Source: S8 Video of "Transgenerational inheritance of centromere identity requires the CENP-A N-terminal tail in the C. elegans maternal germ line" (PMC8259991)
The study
The authors work with the nematode C. elegans, whose chromosomes are holocentric (centromeric protein lies along their whole length). They delete the first 99 amino acids of the N-terminal tail of the centromeric histone CENP-A ("Δ-tail") and compare centromeres and cell division across generations.

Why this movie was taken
It is one of a set of live recordings of fluorescently labelled centromere and kinetochore proteins in the first embryonic division. By its caption, it shows an F2 embryo from a Δ-tail/Δ-tail mother, carrying HCP-4::mCherry (a kinetochore component; single channel, shown in grey). The companion movie, S7, shows an embryo from a full-length/Δ-tail mother. Embryos were dissected out, mounted on agarose and filmed at 20°C on a spinning disk microscope with a 63× objective. The methods give stacks of 10 sections, 1 µm apart, every 10 s; whether the movie is a projection or one plane is not stated. No clock or scale bar is visible in the frames supplied. Strain and marker come from the caption and cannot be confirmed from the frames; the bright spots are not labelled.

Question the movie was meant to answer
Where is HCP-4 during the first embryonic division when the mother has only tail-deleted CENP-A?

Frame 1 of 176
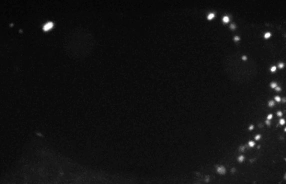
The subject is a one-cell *C. elegans* embryo, in which egg and sperm chromatin normally meet, condense and segregate on the first mitotic spindle. In wild-type worms, CENP-A nucleosomes run along each holocentric chromosome and recruit HCP-4, the worm CENP-C, which builds the outer kinetochore that grips microtubules. Here the mother has only CENP-A lacking its N-terminal tail, so the movie asks whether the chromatin she passes on can still recruit HCP-4.

The zygote appears to be in the pronuclear stage, before mitosis: two very faint, rounded discs sit far apart, near opposite ends of the dark cytoplasm, and are probably the egg and sperm pronuclei. Each is barely brighter than its surroundings, with no distinct chromosomal signal. That fits a little soluble HCP-4 in the nucleoplasm, but autofluorescence is possible, and weak signal before condensation says nothing yet about centromere assembly.

The intense body beside one disc is probably polar-body chromatin, which would mark that end as anterior and that disc as the egg pronucleus. The many compact spots curving around the opposite end seem to lie mostly outside the embryo; they may be sperm released at dissection or autofluorescent granules, and should not be read as this embryo's kinetochores.

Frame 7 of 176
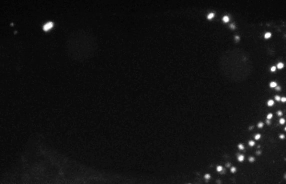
The two pronuclei have begun to approach each other. The presumed sperm pronucleus leaves its end of the embryo by roughly a fifth of its own diameter, and the presumed egg pronucleus shifts inward by less, so this looks like the slow start of migration. In wild-type zygotes, sperm-derived centrosomes organise microtubules that push the sperm pronucleus off the cortex, while dynein on the egg pronucleus draws it along them. The same machinery probably works here; it needs no kinetochores, so this movement does not test the tail-less CENP-A.

HCP-4 still shows no threads or foci inside either pronucleus, only the faint, even haze, as expected before chromosomes condense. The bright spot overlying the sperm pronucleus stayed put as the pronucleus slid beneath it, so it is not pronuclear chromatin. It then nearly vanished as many outside spots abruptly changed brightness together, a probable focus shift that also makes the sperm pronucleus clearer; neither change indicates HCP-4 loading or loss.

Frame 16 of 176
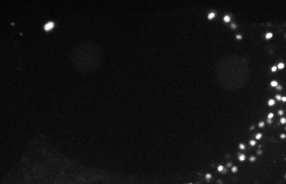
Both pronuclei keep migrating, and much of their movement is now sideways, away from the flank where they began and toward the embryo's long axis. The presumed egg pronucleus shifts by about a third of its diameter and the presumed sperm pronucleus by about a quarter, while the gap between them closes by only about a quarter of a diameter. The presumed polar body and outside spots barely move, so the whole embryo is not drifting. Dynein pulling on sperm-aster microtubules could draw the egg pronucleus inward, with cytoplasmic flow probably contributing; these frames cannot separate the two.

Both pronuclei also look slightly larger and clearer. Wild-type pronuclei swell as they import protein before mitosis, so nuclear import of HCP-4::mCherry is a likely cause, although a change in focal depth could contribute. The signal remains diffuse, without threads or foci, so HCP-4 is not visibly concentrated on chromosomes. Before condensation, that cannot be read as a centromere defect.

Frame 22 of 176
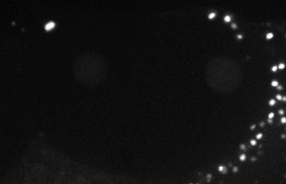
The two pronuclei are now converging more directly: the gap between their centres closes by about 0.4 of a diameter, more than over the previous interval. The presumed sperm pronucleus does most of this, moving inward by about a quarter of its diameter; it first continues sideways, then drifts slightly back as it advances. The presumed egg pronucleus still moves mainly sideways, by over a third of its diameter, so the line joining the pair is now nearly parallel to the embryo's long axis, though both still lie to one side of it.

The sperm asters are probably growing and centring their pronucleus. In wild-type zygotes, the egg pronucleus speeds up once dynein engages those microtubules; that fast phase is not evident here, and the asters are unlabelled.

Both pronuclei look marginally larger, consistent with continued nuclear import. Outside spots brighten or dim without moving appreciably, suggesting another focus shift, so size and brightness need caution. HCP-4 remains diffuse, with no chromosomal threads or foci.

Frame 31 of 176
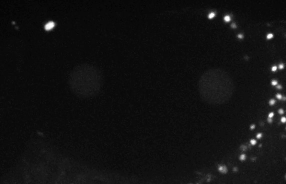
Pronuclear convergence has nearly stalled: the gap between the centres closes by only about a tenth of a diameter, while both pronuclei travel together, each by about a third of a diameter farther from their original flank. The presumed egg pronucleus even slips slightly toward the anterior, so the sperm pronucleus's inward advance scarcely gains on it.

The sperm pronucleus goes sideways, pauses, swings partly back, then resumes, whereas the egg pronucleus moves in steps without reversing. Fluctuating pulls on sperm-aster microtubules could cause the swing. The shared drift suggests cytoplasmic flow or rotation of the cell inside its eggshell; stationary outside spots and polar body do not exclude rotation.

Neither pronucleus has clearly grown, but the HCP-4 haze in the egg pronucleus brightens by about a fifth while the polar body does not, so nuclear import is probably continuing. HCP-4 stays diffuse, without threads or foci, so its recruitment to tail-less CENP-A chromatin remains untested.

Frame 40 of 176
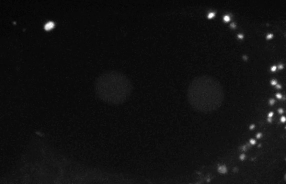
The egg pronucleus has now entered the fast phase of migration that was missing earlier. The gap between the pronuclear centres closes by about one diameter, and the egg pronucleus covers roughly three quarters of that. It first creeps toward the sperm pronucleus, then jumps by more than half a diameter in the last third of the interval. The sperm pronucleus advances by only about a third of a diameter, after a sideways step midway.

In wild-type zygotes, this sudden speed-up marks the moment when sperm-aster microtubules reach the egg pronucleus and dynein on its envelope hauls it toward the centrosomes. That capture is the likely cause here. Cytoplasmic flow alone would not readily explain such an abrupt, one-sided acceleration.

The egg pronucleus looks slightly stretched along its path, perhaps from pulling, though movement during image acquisition could smear it. HCP-4 remains an even haze in both pronuclei, without threads or foci, so centromere recruitment is still untested.

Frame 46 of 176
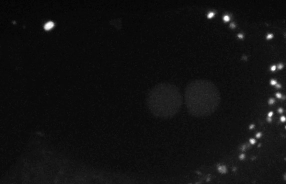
The egg pronucleus finishes its run and the two pronuclei meet in the posterior half of the embryo. It covers nearly one and a half diameters at an almost steady pace, while the sperm pronucleus advances slightly, then slips partly back and ends near where it began. This lopsided approach supports capture by the sperm asters, with dynein on the egg pronucleus pulling it toward the centrosomes. Wild-type pronuclei also meet posteriorly, so this migration machinery seems unimpaired.

A thin dark seam still separates them, and the sperm pronucleus is flattened where it faces its partner, so they are closely apposed, not fused. The egg pronucleus, stretched during the run, is rounder now, as expected if tension or motion smear has eased.

HCP-4 remains an even haze in both, without threads or foci. This is not yet a sign of a defect: in the companion movie from a full-length/Δ-tail mother (S7), HCP-4 is also an even haze when the pronuclei meet. A faint patch near the flank is unidentified.

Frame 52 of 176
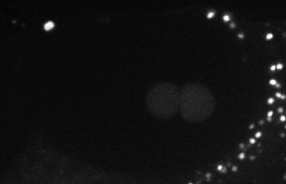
The pronuclei press together more tightly and may be starting to centre. Most of the movement belongs to the sperm pronucleus, which shifts anteriorly and sideways by a little over a tenth of its diameter each way, while the egg pronucleus ends near where it began. In the last step both shift anteriorly together and the line joining them has tilted by several degrees. In wild-type zygotes, dynein pulling on aster microtubules moves the joined pair to the cell centre and rotates it; this could be the first sign, but the shift is small and coincides with a focus change.

The dark seam is lost as the discs slightly overlap, but the notched outline remains. Overlap in depth is a likely explanation, so this does not show fusion or envelope breakdown. The faint flank patch moves anteriorly and fades, perhaps carried by cortical flow.

HCP-4 remains an even haze retained in both pronuclei, suggesting that their envelopes are intact. No threads or foci have formed, leaving recruitment unresolved.

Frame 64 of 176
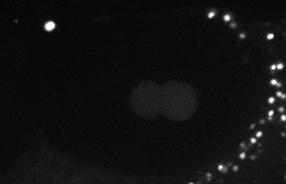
The joined pronuclei are now clearly centring: the pair travels almost half a pronuclear diameter toward the anterior, which strengthens the earlier suspicion of centration. They move as one unit but unevenly, first shifting slightly sideways with no anterior progress, then advancing in a quick step, slowing and speeding up again. In wild-type zygotes, dynein pulls on aster microtubules to bring this complex to the cell centre, and fluctuating forces on the asters would explain the stop-and-go pace here.

The line joining the pronuclei wavers by a few degrees and ends nearly as it began, so the tilt in the last note was not the start of sustained rotation. The unlabelled centrosomes could still begin turning unseen.

Both pronuclei still hold an even HCP-4 haze with crisp edges, so their envelopes are probably intact. The lack of threads or foci is still uninformative, because in the companion S7 embryo, which does go on to load HCP-4 on its chromosomes, the pronuclei show a similar near-even haze while they centre.

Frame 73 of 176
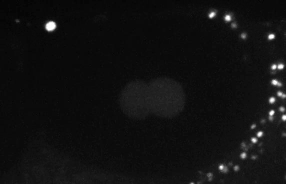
Centration continues and the joined pronuclei may now be starting to rotate. The pair travels about a third of a pronuclear diameter further anteriorly: it advances, stalls for about a third of the interval, then advances again. During or just around that stall the sperm pronucleus swings sideways while its partner barely shifts, tilting the line between them by about 7–8 degrees. The tilt exceeds the earlier wavering and persists to the end. In wild-type zygotes, cortical dynein pulls on astral microtubules to turn the centrosome pair onto the long axis, carrying the pronuclei with it. That could be happening here, though the sperm pronucleus may only be rolling against its partner.

The pronuclear outlines overlap more, from tighter packing or stacking in depth, but both retain distinct contours and an even HCP-4 haze, so nuclear breakdown has probably not begun. HCP-4 still forms no threads or foci. That cannot yet be called failed recruitment, because soluble HCP-4 also largely hides any chromosomal signal at this stage in the companion S7 embryo, and there is no DNA marker here.

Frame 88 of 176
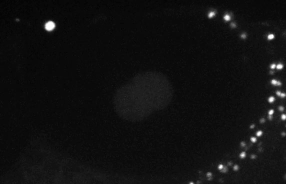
The pronuclear pair is now clearly rotating as centration slows, so the tilt in the last note was probably its start. The line joining the pronuclei swings about 25 degrees further from the embryo's long axis, in steps: turning with a small anterior advance, a brief pause or slight reversal, then a second swing with the egg pronucleus almost stationary along that axis. In wild-type zygotes, centrosomes sit on either side of the pronuclear junction, and dynein pulling on astral microtubules turns them onto the long axis, carrying the pronuclei sideways. This direction fits that, although the centrosomes are unlabelled.

The pronuclei overlap more and their notch becomes shallower, from tighter packing or stacking in depth. Their outlines stay sharp, but toward the end both lobes dim by about a tenth while the polar body does not, so the envelopes may just be starting to leak soluble HCP-4.

HCP-4 remains an even haze, without threads or foci. In the companion S7 embryo, faint patches begin to appear late in rotation and become threads as the haze leaks away, so their absence here is only a first, weak hint of failed recruitment.

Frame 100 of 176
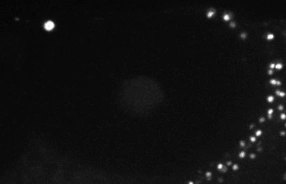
The zygote's pronuclear envelopes are now breaking down, the step that lets spindle microtubules reach the chromosomes. About half of the remaining HCP-4 signal is lost in roughly 40 seconds. The bilobed pair shortens and its anterior lobe's edge softens first; the notch then fills in, leaving one rounder, smaller and dimmer haze with a blurred border. Leakage of soluble HCP-4 into the much larger cytoplasm would explain this. The outside spots and presumed polar body stay bright and sharp, arguing against bleaching or a large focus shift, although the pair turning end-on could add to the rounding. In wild type the sperm pronucleus becomes permeable first (PMC8956289); here the two lobes dim almost together, as far as their overlap allows that to be judged. Some haze lingers, as if membrane remnants slow its escape. The pair hardly moves after a small early anterior shift, so centration is essentially over.

No HCP-4 threads or bars emerge as the haze thins. In the companion S7 embryo they stand out at just this step, so failed recruitment to tail-less CENP-A chromatin is now the better reading. Late condensation is a weak alternative, because histone-labelled chromosomes of the same maternal genotype (S4) are already condensed by breakdown; traces below detection remain possible.

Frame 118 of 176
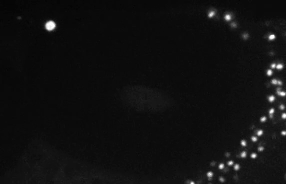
The zygote is probably forming its mitotic spindle. The HCP-4 haze stays round at first, then reshapes steadily into a tapered ellipse: it narrows by about a third, lengthens by roughly a quarter, mostly toward the posterior, and ends only slightly tilted from the long axis. Microtubules growing from two centrosomes into the former nuclear space would produce this, with remnant membranes and organelle exclusion probably holding soluble HCP-4 around the spindle. The orientation supports near-complete rotation. Because the haze held its round form at first, the last note's rounding may partly reflect end-on turning, and this reshaping is firmer evidence of breakdown.

Wild-type HCP-4 would now mark condensed chromosomes and, by metaphase, line both faces of the plate. No plate, line or paired foci appear here, strengthening the case for failed recruitment. Chromosomes without kinetochores also let poles separate early in other work, but the unlabelled poles cannot be judged. The last dimming coincides with a focus shift.

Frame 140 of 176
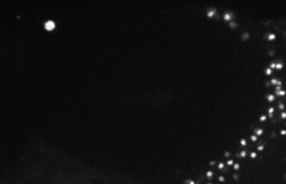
The mitotic spindle probably lengthens and lines up with the embryo's long axis, then loses the soluble HCP-4 held around it. The haze first narrows and stretches by roughly a third, losing most of its tilt, as expected if cortical dynein pulls on astral microtubules at both poles. It then fades rapidly until only a trace remains, centred slightly toward the posterior. The polar body and outside spots stay bright, so bleaching or a large focus shift is unlikely; soluble HCP-4 is probably dispersing as remnant membranes open. The posterior bias could reflect spindle displacement, as in wild type, or uneven fading.

Wild-type HCP-4 would mark a metaphase plate and then two separating chromosome sets, and the companion S7 embryo shows both. Neither appears here, even with the haze almost gone, which further favours failed recruitment. Stretching could be anaphase or early pole separation without kinetochores; poles move apart early in a histone- and pole-labelled embryo of the same maternal genotype (S4), but here poles and DNA are unlabelled and segregation is unknown. Two pinpoints seen in a single exposure are probably detector noise, not kinetochores.

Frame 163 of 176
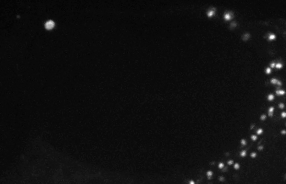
The zygote loses the last HCP-4 haze around its presumed spindle and probably begins cytokinesis. The trace shrinks to a thin streak along the long axis, slightly toward the posterior, weakens to a fraction of its brightness and is barely distinguishable from background by the end. It tilts one way and then the other between exposures, perhaps with the rocking that a wild-type anaphase spindle shows. The streak is probably soluble HCP-4 in the spindle midzone, but traces on unsegregated chromatin are possible: in a histone-labelled embryo of the same maternal genotype (S4), chromatin is drawn out along the spindle at about this stage. Part of the fading is uncertain, because midway the outside spots change brightness together, indicating another focus shift, and the polar body also dims.

Near mid-length, on the flank that carries the polar body, the cytoplasm starts to draw in from the eggshell late in the interval, which is probably the start of the cleavage furrow.

In the companion S7 embryo, HCP-4 rides to the poles on two separating chromosome sets. No paired bars appear here, which fits failed recruitment. About three and a half minutes have passed since the haze collapsed, too early to expect daughter nuclei refilled with HCP-4, so their absence says little.

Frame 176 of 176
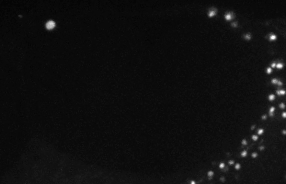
The zygote is dividing as the movie ends: a probable cleavage furrow deepens as a dark wedge near mid-length, cutting inward from the flank beside the polar body to roughly a fifth of the cell's width, with little change on the opposite flank. One-sided furrowing is normal in the one-cell worm embryo (PMC12013513), so this does not itself show a defect. The cell has clearly entered mitotic exit, but division is not complete.

No HCP-4 reappears on chromosomes. Two very faint, broad patches lie about half an embryo length apart on the long axis; they are probably organelle-poor regions around the spindle poles, although very weakly filled nuclei are not excluded. Only about four minutes have passed since the haze collapsed, and the companion S7 embryo has not refilled its daughter nuclei with HCP-4 by the end of its movie either, so the lack of bright nuclei here is not evidence of failed nuclear assembly.

Across the movie, HCP-4 enters both pronuclei and surrounds the presumed spindle, yet never visibly concentrates on chromatin. The protein was therefore probably available but not recruited, most simply because this chromatin lacks functional CENP-A. Without CENP-A or DNA markers, the movie cannot tell whether CENP-A itself is missing or present but unable to bind HCP-4.

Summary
Egg and sperm chromatin meet on the first spindle, where HCP-4 normally binds CENP-A nucleosomes and builds kinetochores. Each image is held for three frames, so at 10 s per image the movie lasts about 9.7 min. Both pronuclei filled with diffuse HCP-4 as they migrated and were clearly visible but far apart by 1.7 min (frame 31). The egg pronucleus then accelerated, probably hauled by dynein along sperm-aster microtubules, and met its partner posteriorly by 2.5 min (frame 46). The pair was centring at 3.5 min (frame 64) and had rotated by 4.8 min (frame 88), when the haze began to dim. By 5.5 min (frame 100) it was one smaller, blurred haze, as expected from nuclear envelope breakdown. This haze tapered and stretched, probably around the spindle, and was nearly gone by 7.7 min (frame 140). A probable cleavage furrow appeared on one flank at about 9 min (near frame 160) and was still deepening at the end (frame 176). Migration, centration and rotation, which need no kinetochores, looked largely normal. HCP-4 never formed threads, a plate or separating bars. The cell began to divide, but chromosome segregation could not be seen.

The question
The movie answers partly. HCP-4 is diffuse in both pronuclei before mitosis (frames 31 and 64), remains as a haze around the presumed spindle after probable envelope breakdown (frames 100–118), then disperses (frames 140–176). It is never visibly concentrated on chromosomes. The haze before breakdown is not diagnostic, because the companion embryo from a full-length/Δ-tail mother (S7) looks much the same then. Frames 88–140 are the telling ones: S7 shows HCP-4 threads as its haze leaks, then a plate, then two separating bars, and this embryo shows none of them. The protein was present, so recruitment probably failed, most simply because functional CENP-A is absent. Chromosomes do condense in a histone-labelled embryo of the same maternal genotype (S4), so missing condensation is an unlikely reason. Without DNA or CENP-A markers in this embryo, traces below detection or out of focus cannot be excluded, nor can the movie show why recruitment failed.

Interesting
1. HCP-4 lingers around the presumed spindle after apparent breakdown: about half the signal leaks away in 40 s, and the rest takes about two more minutes. Remnant envelope membranes may retain soluble protein without chromatin binding; ROD-1 also forms a spindle-shaped haze in the same maternal genotype (S6). Moderately sure; co-image a membrane marker, tubulin and inert nuclear mCherry, and measure HCP-4 mobility by photobleaching.

2. The last HCP-4 is a thin streak along the spindle axis, while the furrow begins at mid-length. It may be soluble protein in the midzone, or a trace on unsegregated chromatin: S4 shows chromatin drawn out along the axis, and in S2 (same maternal genotype) KNL-2 foci lie on a similar stretched mass late in division. Low confidence; film HCP-4 with histone and membrane markers through cytokinesis.

3. The presumed polar body stays visible while pronuclear chromatin never lights up, and it becomes rounder between frames 1 and 64. The body is bright in S7 too, so this is not specific to the Δ-tail mother. It might retain HCP-4 from oocyte meiosis, where some kinetochore proteins load independently of CENP-A in other work, or be autofluorescent. Compare with unlabelled siblings, add a DNA marker and film from meiosis.

